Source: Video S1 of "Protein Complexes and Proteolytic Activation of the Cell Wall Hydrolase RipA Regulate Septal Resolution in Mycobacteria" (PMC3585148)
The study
The authors ask how mycobacteria control RipA, an enzyme that cuts crosslinks in peptidoglycan, the mesh of the bacterial cell wall. They change the amount or form of RipA in Mycobacterium smegmatis and other mycobacteria and examine the cells.

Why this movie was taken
It follows live M. smegmatis made to overexpress catalytically active, wild-type M. smegmatis RipA; a companion movie uses a catalytically inactive mutant. The cells carry a tetracycline-inducible plasmid with RipA fused to GFP and grow on an agar pad containing the inducer anhydrotetracycline (100 ng/mL) at 37°C. The single grey channel is GFP fluorescence, which marks cells expressing the construct and is used to follow division and whether cells stay intact. Epifluorescence, 100x oil objective, one field, one image every 10 min; 59 frames. No clock or scale bar is visible in the first and last frames, and the time from induction to the first frame is not stated.

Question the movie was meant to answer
How do growth, shape, division and integrity of individual cells behave over time while wild-type RipA is overexpressed?

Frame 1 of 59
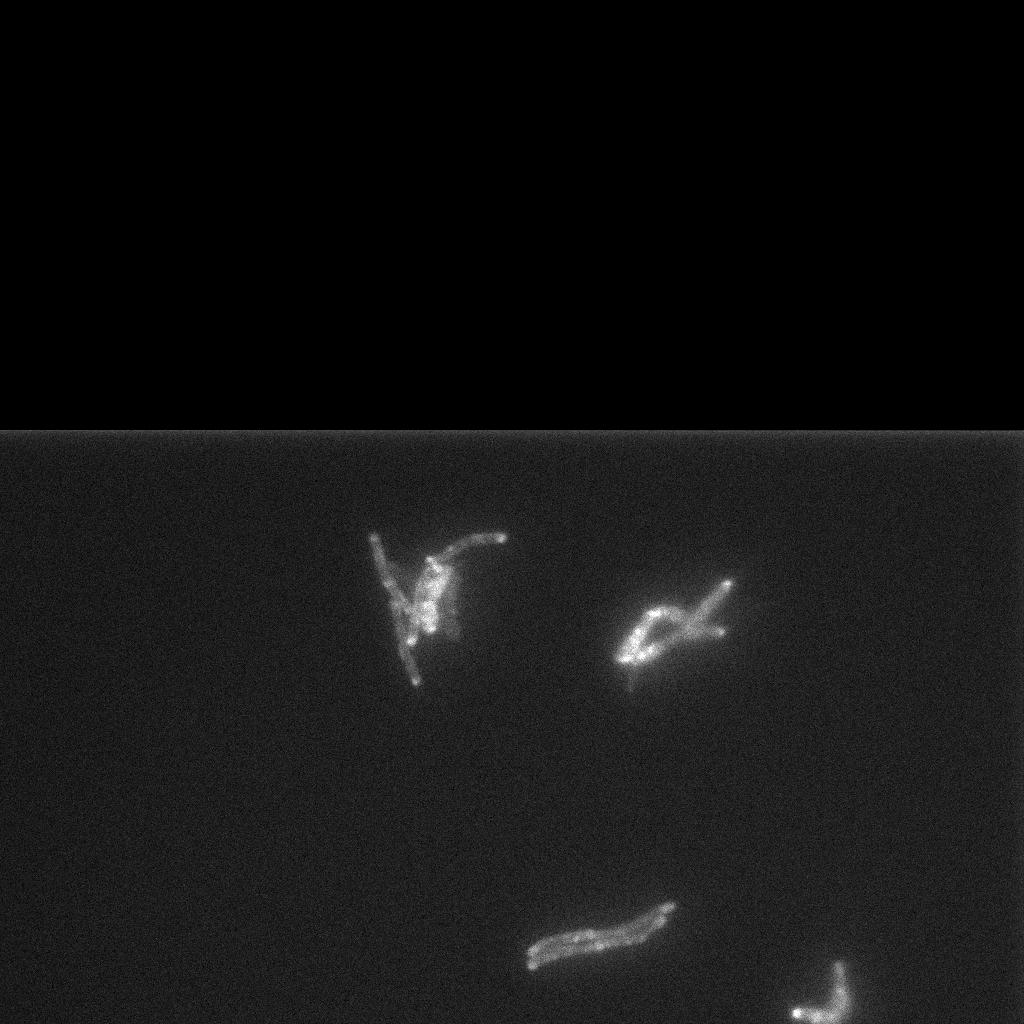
These *Mycobacterium smegmatis* cells live inside a peptidoglycan mesh that holds them against turgor and keeps them rod-shaped. From other work, mycobacteria add new wall mainly near their poles rather than along their sides [PMC6231781], and divide by building a septum that hydrolases must then cut so the daughters can part. RipA is one of these: an exported endopeptidase that cuts within the peptide stems that tie the mesh together [PMC7064781], normally kept in check because the same cut in the wrong place would weaken the wall. Here the inducer drives extra, active RipA-GFP, testing whether cells can contain the surplus or whether it disturbs their growth, division and integrity.

At this point the cells already make the fusion, and most are slender, even-width rods. The brightest bodies in one group look stubbier and wider than its rods, so swelling may have begun there, though overlap could do the same. RipA-GFP is concentrated at many tips and in spots along the cells, which fits RipA's reported place at poles and septa [PMC2912383], though fluorescence cannot show how much is exported or actively cutting. Some rods lie side by side and others meet at sharp angles, probably sisters that stayed together after division, as mycobacteria commonly do. A single frame cannot show whether they are growing.

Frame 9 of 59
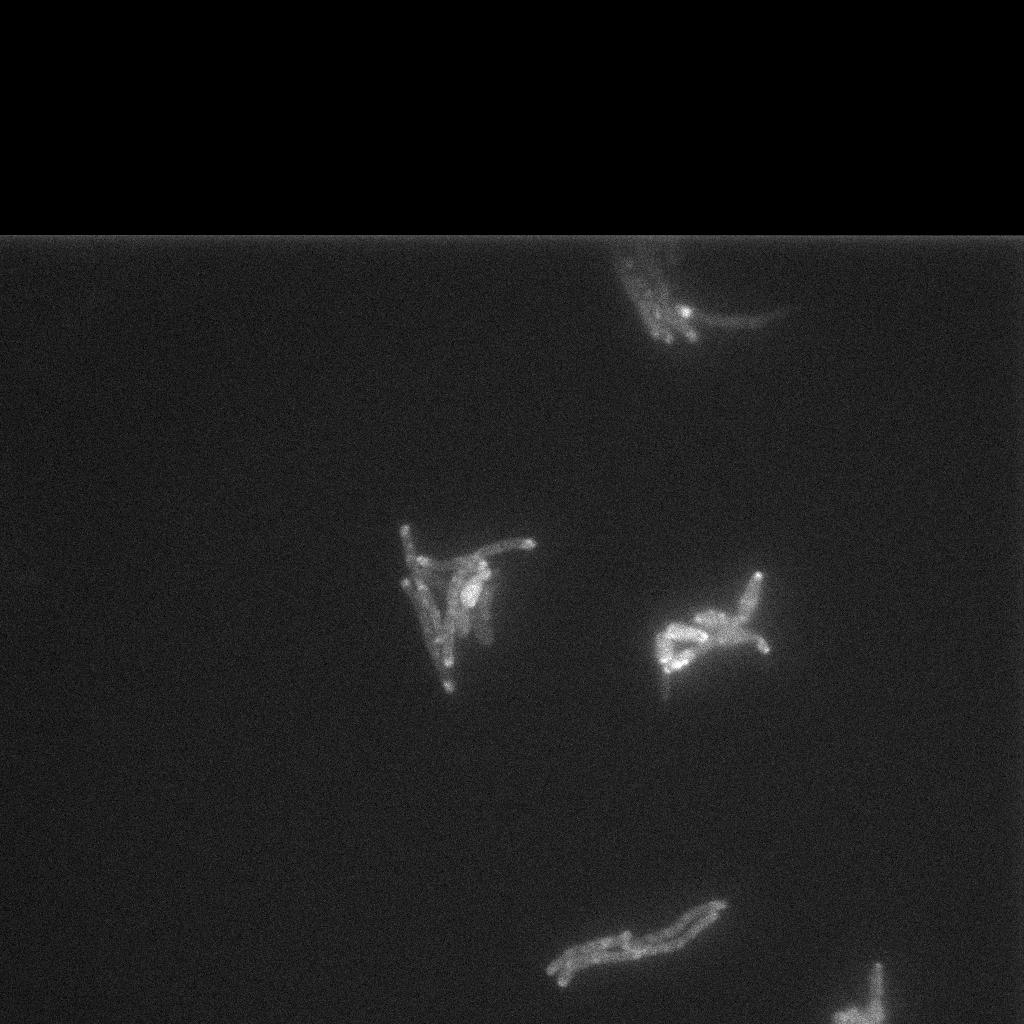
The surplus RipA has probably already cost one cell its envelope, while others still grow and part. In the group beside the looped one, two bright, stubby bodies lie end to end; within the last 10 minutes the lower one vanishes and the whole group loses about 14% of its fluorescence. The rods around it stay sharp and the upper body stays bright, so wall failure and spilled GFP fit better than a shift among stacked cells or defocus. A weakened wall giving way under turgor would act this fast.

The cycle continues elsewhere. The side-by-side pair is about a fifth longer after 80 minutes and has a kink near its middle, probably a developing division site. In the looped group, the closed loop opens early and new ends appear. This fits the abrupt V-shaped snapping known in mycobacteria, when hydrolases weaken the septal wall and the outer layer tears. A long rod in the other group later gains a separate tip along its side, also suggesting daughters separating.

The looped group's centre looks broader, perhaps early swelling or just overlap. The upper group entered as the field drifted.

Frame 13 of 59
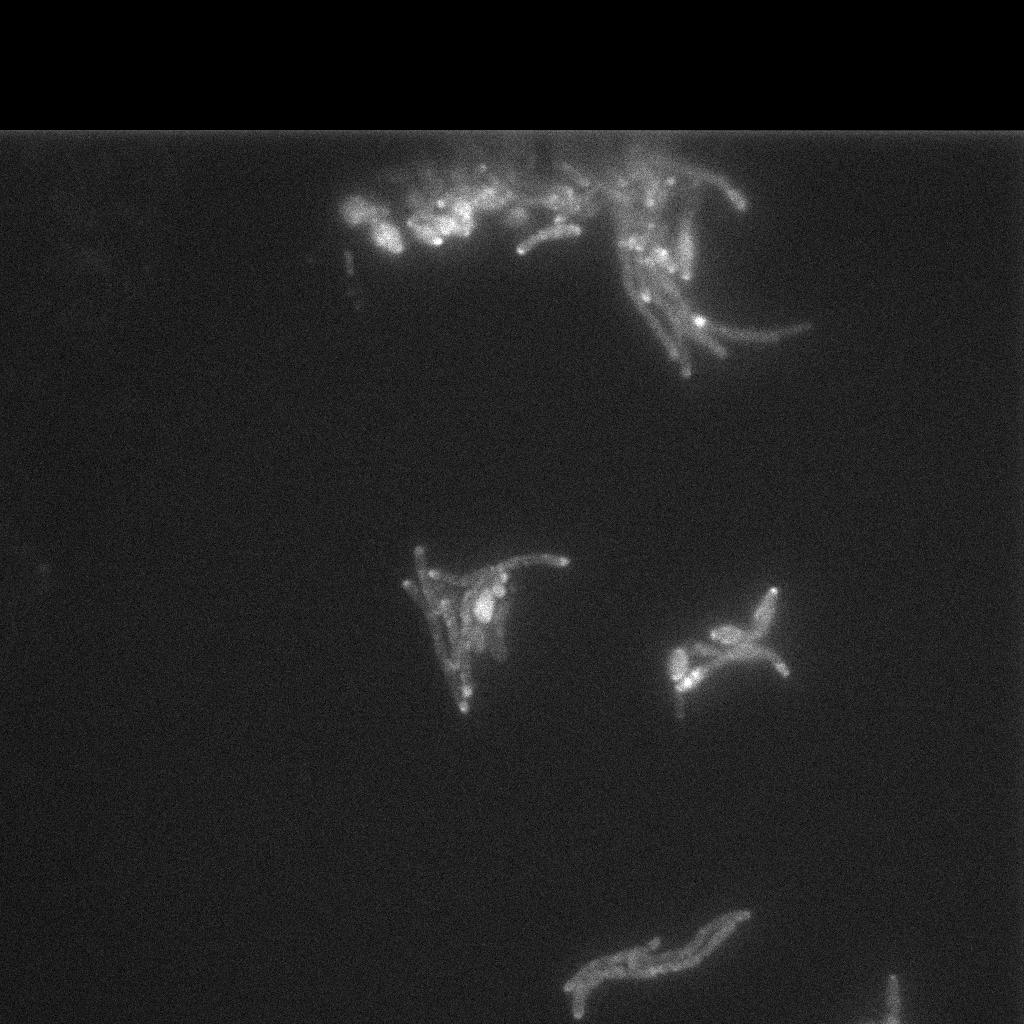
Some cells are now losing their rod shape and another has probably lysed, while neighbours keep growing, so the surplus RipA is not affecting all of them equally. In the looped group, one segment of the bright curved body disappears in the first 10 minutes, and the group loses about 12% of its fluorescence. A short oval and a bright remnant stay in place on either side, so a single compartment seems to have spilled its GFP. The broad centre resolves into another oval, and the upper arm thickens into a spindle behind its bright tip. That supports real swelling over mere overlap. Excess cutting of the mesh would probably let turgor push the side wall outward, and these bulged cells still hold their GFP.

The compact body in the neighbouring group also stays bright and oval after the body beside it was lost, so touching cells fail independently. That group's outstretched arm lengthens by about a fifth, and the side-by-side pair, still slender, grows slightly while a tip projects from its kink, consistent with daughters separating. Rounded, clumped cells enter with the drift beside normal rods, but when they swelled is unknown.

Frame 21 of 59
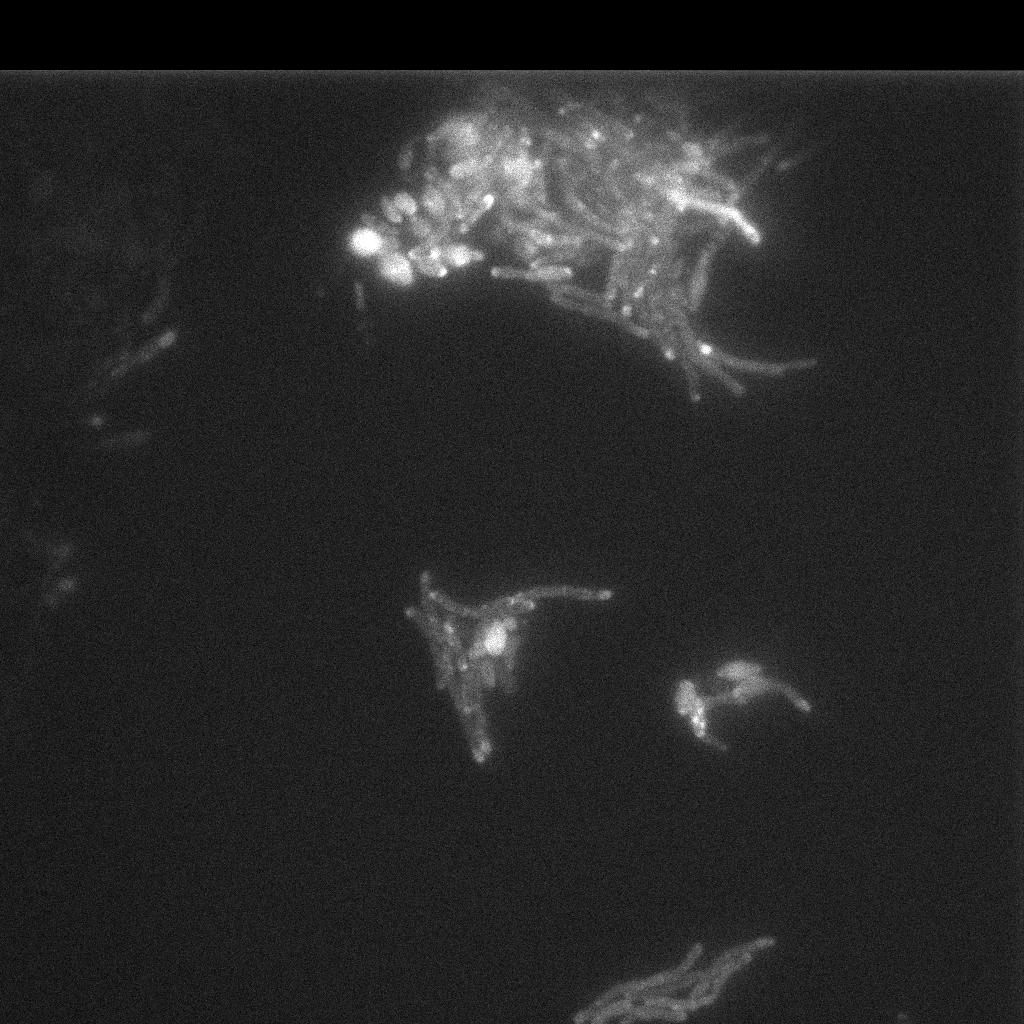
Cells that lost rod shape are now failing outright. In the looped group, the swollen spindle with the bright tip disappears in the first 10 minutes of this interval, about 130 minutes into the movie, while the ovals beside it remain. The group loses nearly a quarter of its fluorescence and does not regain it, so the cell probably burst under turgor rather than folding onto its neighbour. In the large cluster, one of the bright, swollen cells packed behind the edge vanishes just as abruptly half an hour later, with the cells on both sides intact. The remaining ovals hold their signal, so swelling does not mean immediate bursting.

An edge cell of that cluster goes from a dim, blurred oval to a bright, nearly round body over about 30 minutes and then persists, as if its side wall no longer imposes a rod shape while its membrane still retains the fusion. It also comes into focus, so the rounding may be older than it looks.

Many other cells stay slender and multiply: a sharply bent pair swings out of the cluster, the neighbouring group's arm extends, and the side-by-side pair becomes a bundle of several rods. Tolerance thus still differs between cells, perhaps with active RipA level or the age of their wall.

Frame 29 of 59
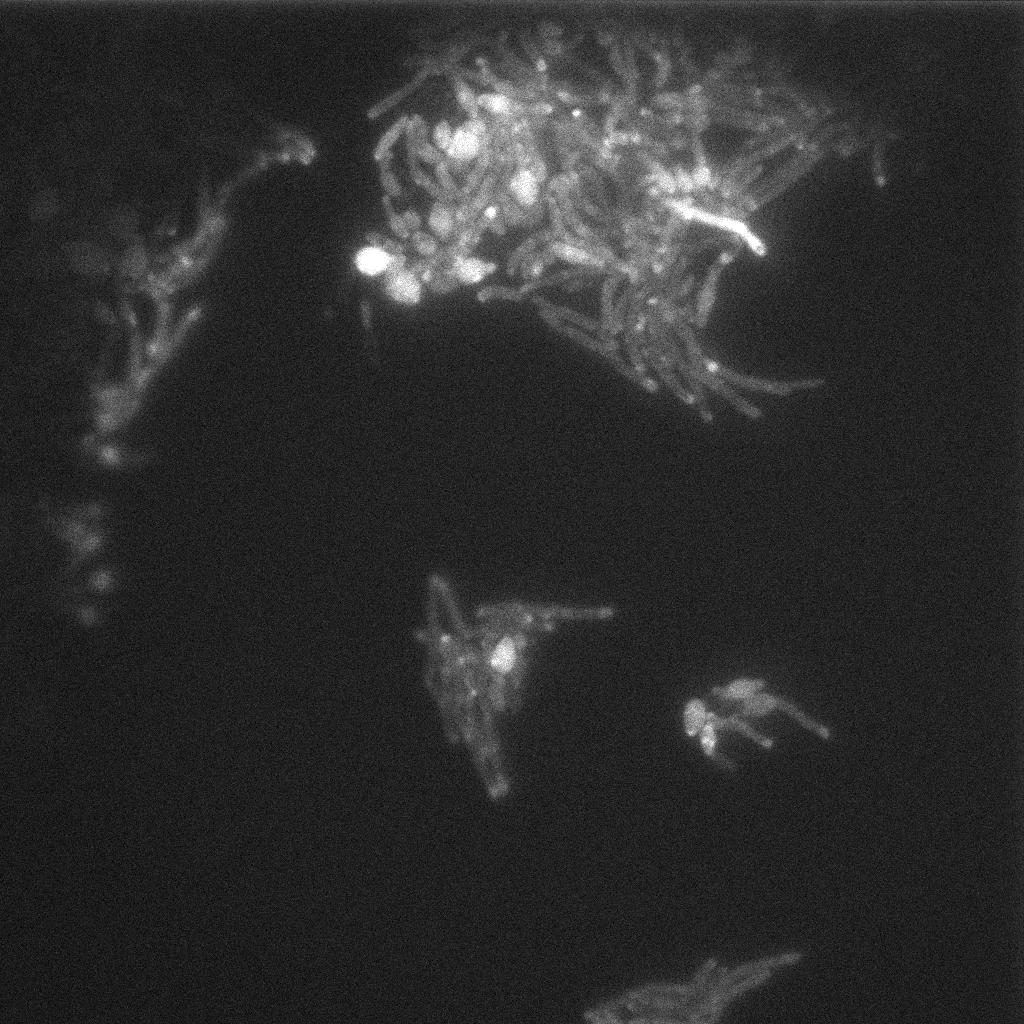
The population now contains cells that still proliferate, cells that have lost rod shape but survive, and others that are probably lysing. On the cluster's lower margin, a slightly thickened compartment joined end to end with a slender one loses its signal within 10 minutes, while the slender half and the rods around it stay sharp. Its wall therefore seems to have failed without rounding up first, so gross swelling is not a required step. One lobe of a two-lobed swollen cell near the edge also dims abruptly.

The rounded edge cell and its swollen neighbours keep their signal for all 80 minutes, and two more broad bodies become distinct inside the cluster, though sharper focus may have helped reveal them. Enough envelope remains there to hold turgor and GFP.

Septal cutting still works elsewhere. In the neighbouring group, the curved link between the upper rods and the arm opens early, leaving the rods splayed. In the looped group, a slender rod swings a free tip out late, while its outer arm lengthens and its ovals persist.

The cluster's brightest bent rod keeps its shape and barely lengthens, so it may be arrested. Bright fusion signal therefore does not predict swelling, perhaps because exported, processed RipA matters more than total fluorescence.

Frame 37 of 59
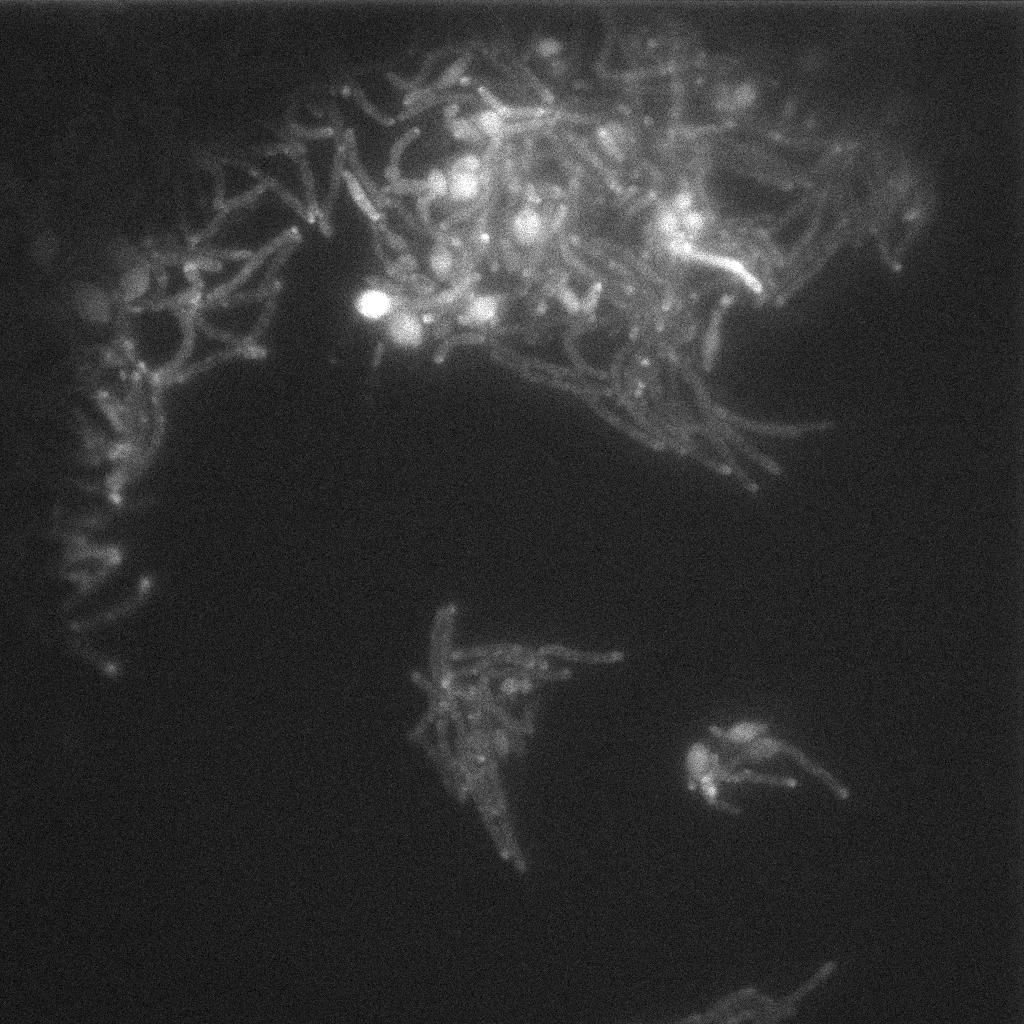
A rounded cell has now probably lysed after surviving for hours. In the neighbouring group, the compact bright oval, survivor of the two bright bodies seen at the start, holds its signal for most of the interval, then within a single 10-minute step collapses to a faint remnant, while the rods around it stay sharp. The group as a whole loses about 13% of its fluorescence. That selective loss fits a breached envelope spilling RipA-GFP better than defocus or a shift beneath neighbours. Losing rod shape can therefore be an intermediate state, in which a thinned wall resists turgor until a later cut or weak spot gives way.

Not every deformed cell fails: the large cluster's edge cell and its swollen neighbour persist, and the bodies at the base of the bright bent rod become rounder. That rod still does not lengthen, supporting arrest.

Other cells keep growing. A rod inside the cluster kinks and then folds into a sharp V, consistent with septal snapping, and slender rods extend from the neighbouring and looped groups. Rods in the upper side group also splay apart, though sharper focus exaggerates their apparent spread.

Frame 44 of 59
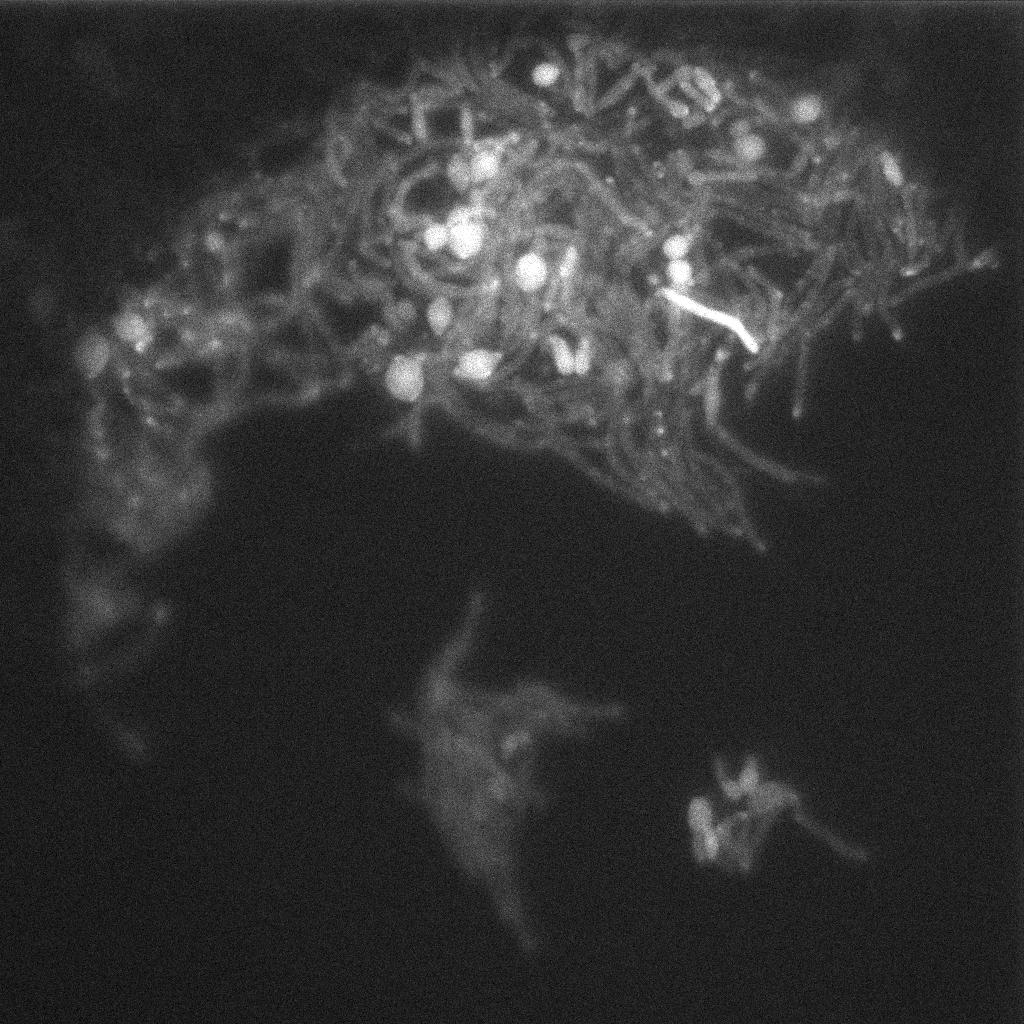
The large cluster's rounded edge cell now probably lyses, the clearest case so far that a cell can survive for hours without rod shape and then fail. It stays very bright for the first 30 minutes, then drops sharply in signal and size within one 10-minute step, lingers as a smaller body, then disappears by the end. Its equally swollen neighbour stays bright and sharp, so defocus is unlikely. The stepwise loss suggests an initial leak or partial collapse, then loss of the remnant, rather than one clean burst. A short bright cell in the cluster's upper part is lost more simply, gone in 10 minutes among sharp neighbours, and of at least three round bodies beside the bright bent rod only two remain once focus sharpens.

Damage also reaches recently divided cells: a V-shaped pair in the cluster thickens into two stubby bodies, probably because turgor widens weakened side walls faster than the poles extend. The bright bent rod still does not lengthen.

Slender rods keep multiplying, closing the gap to the upper side group and pushing tips beyond the cluster's far edge. In the looped group a swollen oval folds open into a V, so a cell that has widened can apparently still part its daughters. The neighbouring group is too defocused to judge further lysis.

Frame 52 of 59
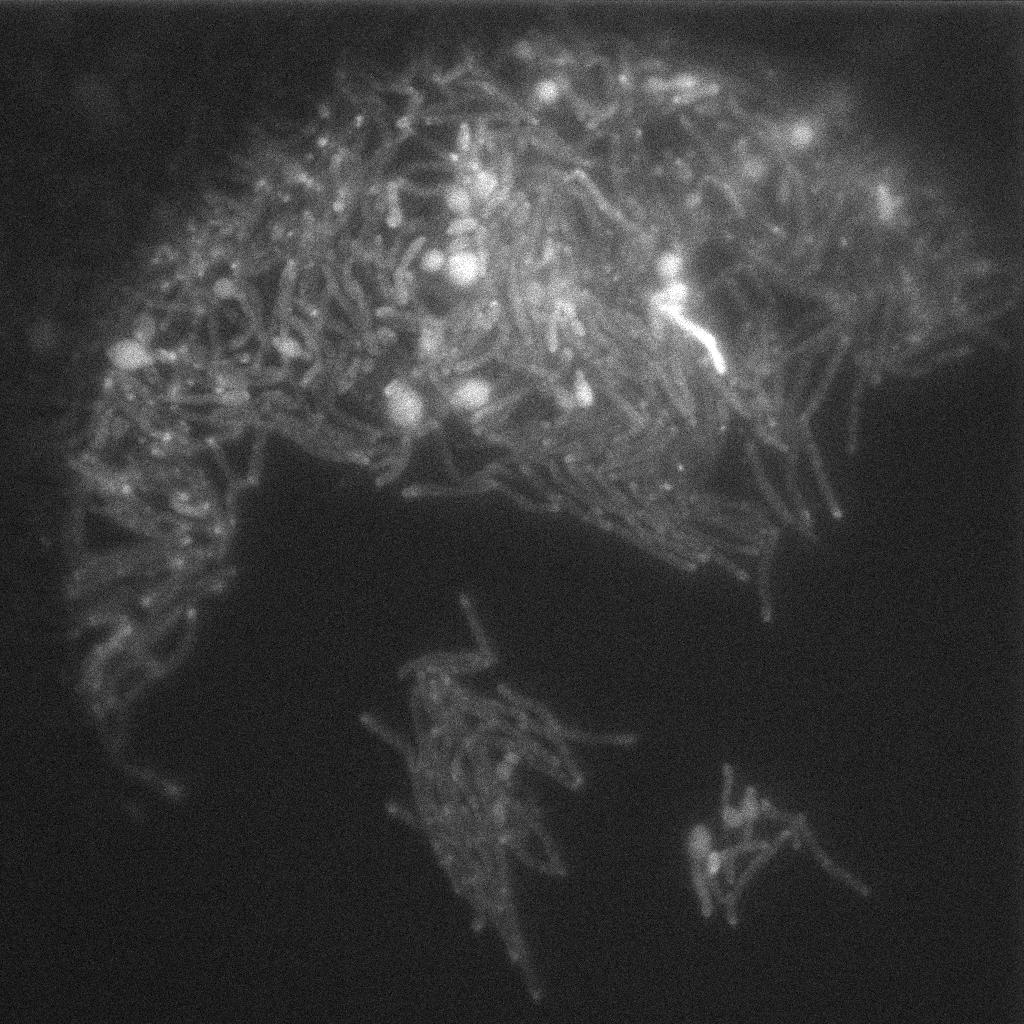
Lysis is now frequent among deformed cells. In the looped group a broad, dim swollen cell disappears in the first 10 minutes, and in the large cluster a short, thick cell vanishes later, leaving only small bright specks. Two more probably lyse in the same final 10 minutes: the round body at the cluster's centre holds its shape and strong signal for over an hour and then is gone, and one of the two stubby daughters from the V-shaped pair fades to a dim remnant while its sister stays bright. Focus also changes at that moment, but swollen cells close by keep their signal, so refocusing alone is unlikely to explain either loss. Turgor probably found a weak point in walls that had already been stretched. Because the sister survives, the two daughters' envelopes evidently fail independently, even after a shared division history.

Slender rods still proliferate, crowding the cluster and pushing new tips past its lower edge. The neighbouring group, readable again after refocusing, consists mostly of narrow rods, arguing against widespread swelling there. In the looped group, persistent ovals sit beside slender, extending rods. The bright bent rod still shows no clear elongation.

